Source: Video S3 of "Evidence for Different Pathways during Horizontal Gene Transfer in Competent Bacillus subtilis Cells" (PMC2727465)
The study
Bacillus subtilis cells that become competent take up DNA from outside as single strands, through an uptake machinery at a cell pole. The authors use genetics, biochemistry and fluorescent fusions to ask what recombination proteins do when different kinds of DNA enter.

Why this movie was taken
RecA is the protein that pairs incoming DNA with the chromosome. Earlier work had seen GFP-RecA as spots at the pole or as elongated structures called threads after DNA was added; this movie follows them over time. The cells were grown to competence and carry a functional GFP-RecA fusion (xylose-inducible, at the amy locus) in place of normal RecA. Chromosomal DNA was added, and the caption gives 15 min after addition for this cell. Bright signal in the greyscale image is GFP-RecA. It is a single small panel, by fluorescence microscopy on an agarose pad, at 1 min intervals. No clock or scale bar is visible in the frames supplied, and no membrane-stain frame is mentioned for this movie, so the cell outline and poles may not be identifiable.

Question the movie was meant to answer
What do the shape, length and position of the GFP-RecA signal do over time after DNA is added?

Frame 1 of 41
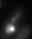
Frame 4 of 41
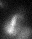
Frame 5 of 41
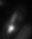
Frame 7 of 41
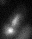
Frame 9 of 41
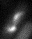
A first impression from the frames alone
The dominant RecA focus fades, but the thread neither lengthens nor gains matching signal. Seen: RecA starts in one intense focus with a faint band (frames 1, 3, 5). By frames 17-22 the base and thread are nearly equal. Frames 27-30 and 39-41 show a thread with no dominant terminal focus. Each frame is scaled to its own peak, so the notes judged brightness against the neighbour: the focus fell from about five times to about twice the neighbour, while the thread stayed near twice throughout and the whole structure did not lengthen steadily. Known: RecA filaments turn over by nucleation, growth and ATP-linked disassembly. Inference: a simple model in which a polar store of RecA is spent to extend a thread predicts matching gain or growth, and neither is evident. The focus could be a store that returns RecA to the cytoplasm, a dense filament on entering DNA that is used up, or a bundle that loosens. Bleaching and focus drift could cause part of the decline.

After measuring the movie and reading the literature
Bright RecA spot evens out; thread stays same
In one DNA-treated Bacillus cell, a bright spot of the recombination protein RecA lost about half its peak brightness within about eight minutes while its thread stayed the same length and gained no matching light, but whether the spot itself lost more protein than the thread is not secure.

The question is whether a bright RecA spot at the base of a thread is spent to build the thread. The decisive tests, raw z-stacks, a bleaching curve, a no-DNA control and photoconversion, cannot be run on these files. What follows rests on one cell.

Each frame is stretched to its own range, so I used ratios within frames and a reference patch that follows the drifting neighbour. The first reader's visible change is real. The base peak was 4.5-6 times the neighbour in frames 1, 3 and 5, about 2.7 times in mid-movie and 2.2 at the end. The thread peak stayed near 2-2.6, and length did not trend. The two peaks were nearly equal by frames 8-9, earlier than first stated.

The stronger claim, that the base loses protein which the thread does not, is not secure. Compared by total light, without any reference cell, base over thread falls from 1.39 to about 1.04, but returns to about 1.2 in frames 22-35, and the size of the fall depends on where the structure is divided. Two of the first six frames already lie in the later range for base light. The thread also dims against the neighbour. The best reading is therefore that a compact focus spreads out while the whole structure slowly fades.

Focus matters. Frame 4 loses a third of base light and frame 5 regains it, and frames 11 and 34 return to a high peak ratio when the thread is blurred. Simulated blur does not reproduce the lasting fall, but tilt in depth is not excluded. Nor is bleaching faster than in the neighbour, with hidden transfer. Lost light did not appear as lasting cytoplasmic signal.

Other movies give weak support: 1 of 3. S1 shows an early relative fall that later reverses as the thread shrinks. S2 goes the other way: its thread gains light without base loss, then its base brightens as the thread shortens. S4 has a fading focus, but I cannot show that it is a thread base. The thread in S3 is already extended at frame 1, so its failure to grow hardly tests a store.

The source paper says RecA loses its static position at the pole after DNA, and draws a spot giving way to a thread; I found no intensity balance. It concedes that retraction in S2 may be bleaching. RecA remodelling in B. subtilis and dissolving RecA stores in E. coli are known. What is left as new is one brightness comparison in one cell. Store, used-up filament and loosening bundle remain untested.

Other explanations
1. Axial movement or tilt (about 25%). For: frame 4 loses about a third of base light and frame 5 regains it; frames 11 and 34 show the early peak ratio when the thread is blurred. Against: thread width is the same in early and mid sharp frames; the base keeps sharp structure later; the lower peak lasts more than 30 frames. The blur test is two-dimensional, not a z model.
2. Whole-cell bleaching faster than the neighbour, with or without hidden transfer to the thread (about 25%). For: both halves fall against the neighbour and the integrated ratio partly recovers; the authors raise bleaching for S2. Against: uniform bleaching alone cannot change the base/thread peak ratio; a crude noise-based neighbour signal falls only about 23% by frames 9-16.
3. A conserved store spent to extend the thread, as the only process (about 5%). Against: no thread gain in S3 in neighbour-normalised light; in S2 thread light rises from 79-114 to 187 by frames 9-10 while base is 173 to 205-229, so the measure can see gain. Not excluded if bleaching hides it.
4. Display scaling or neighbour drift alone (under 5%). Against: the peak ratio needs neither.

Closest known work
Nearest: PMC2727465 (source, opened): polar RecA loses its static position after DNA and threads remodel each minute. Left as new: only the base-versus-thread brightness comparison, in one cell.
PMC9769622 (opened, passages): B. subtilis RecA foci and threads at breaks extend, split, shift and gain intensity within 20 s. Same: remodelling and intensity change. Differs: breaks, not uptake; no base-to-thread balance in the passages read.
PMC6363387 (opened, passages): E. coli polar RecA-GFP stores dissolve after UV within about an hour and flood the cell. Same: loss of a bright focus. Differs: species, damage, and a cytoplasmic gain that I do not see.
PMC2216020 (opened, passages): polar GFP-RecA, then threads after DNA, in competent cells; no decay kinetics in the passages read.
PMC8443446 (opened, passages): E. coli RecA structures form and disassemble within minutes at breaks.

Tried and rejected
My first draft claimed that the base selectively lost about a third of its light; withdrawn after the reference-free ratio recovered to about 1.2 and proved split-dependent. Fixed neighbour box: rejected for drift. Fixed 80th-percentile region: inflated by drift and glow; tracked patch used instead. Axial split without drift correction exaggerated late base loss, 378 to 88. Background noise as absolute scale: crude guide only. Cytoplasmic return: no lasting gain; small region. S2 after frame 12 and S4 frames 23-29: reference unstable. Literature searches: checks.

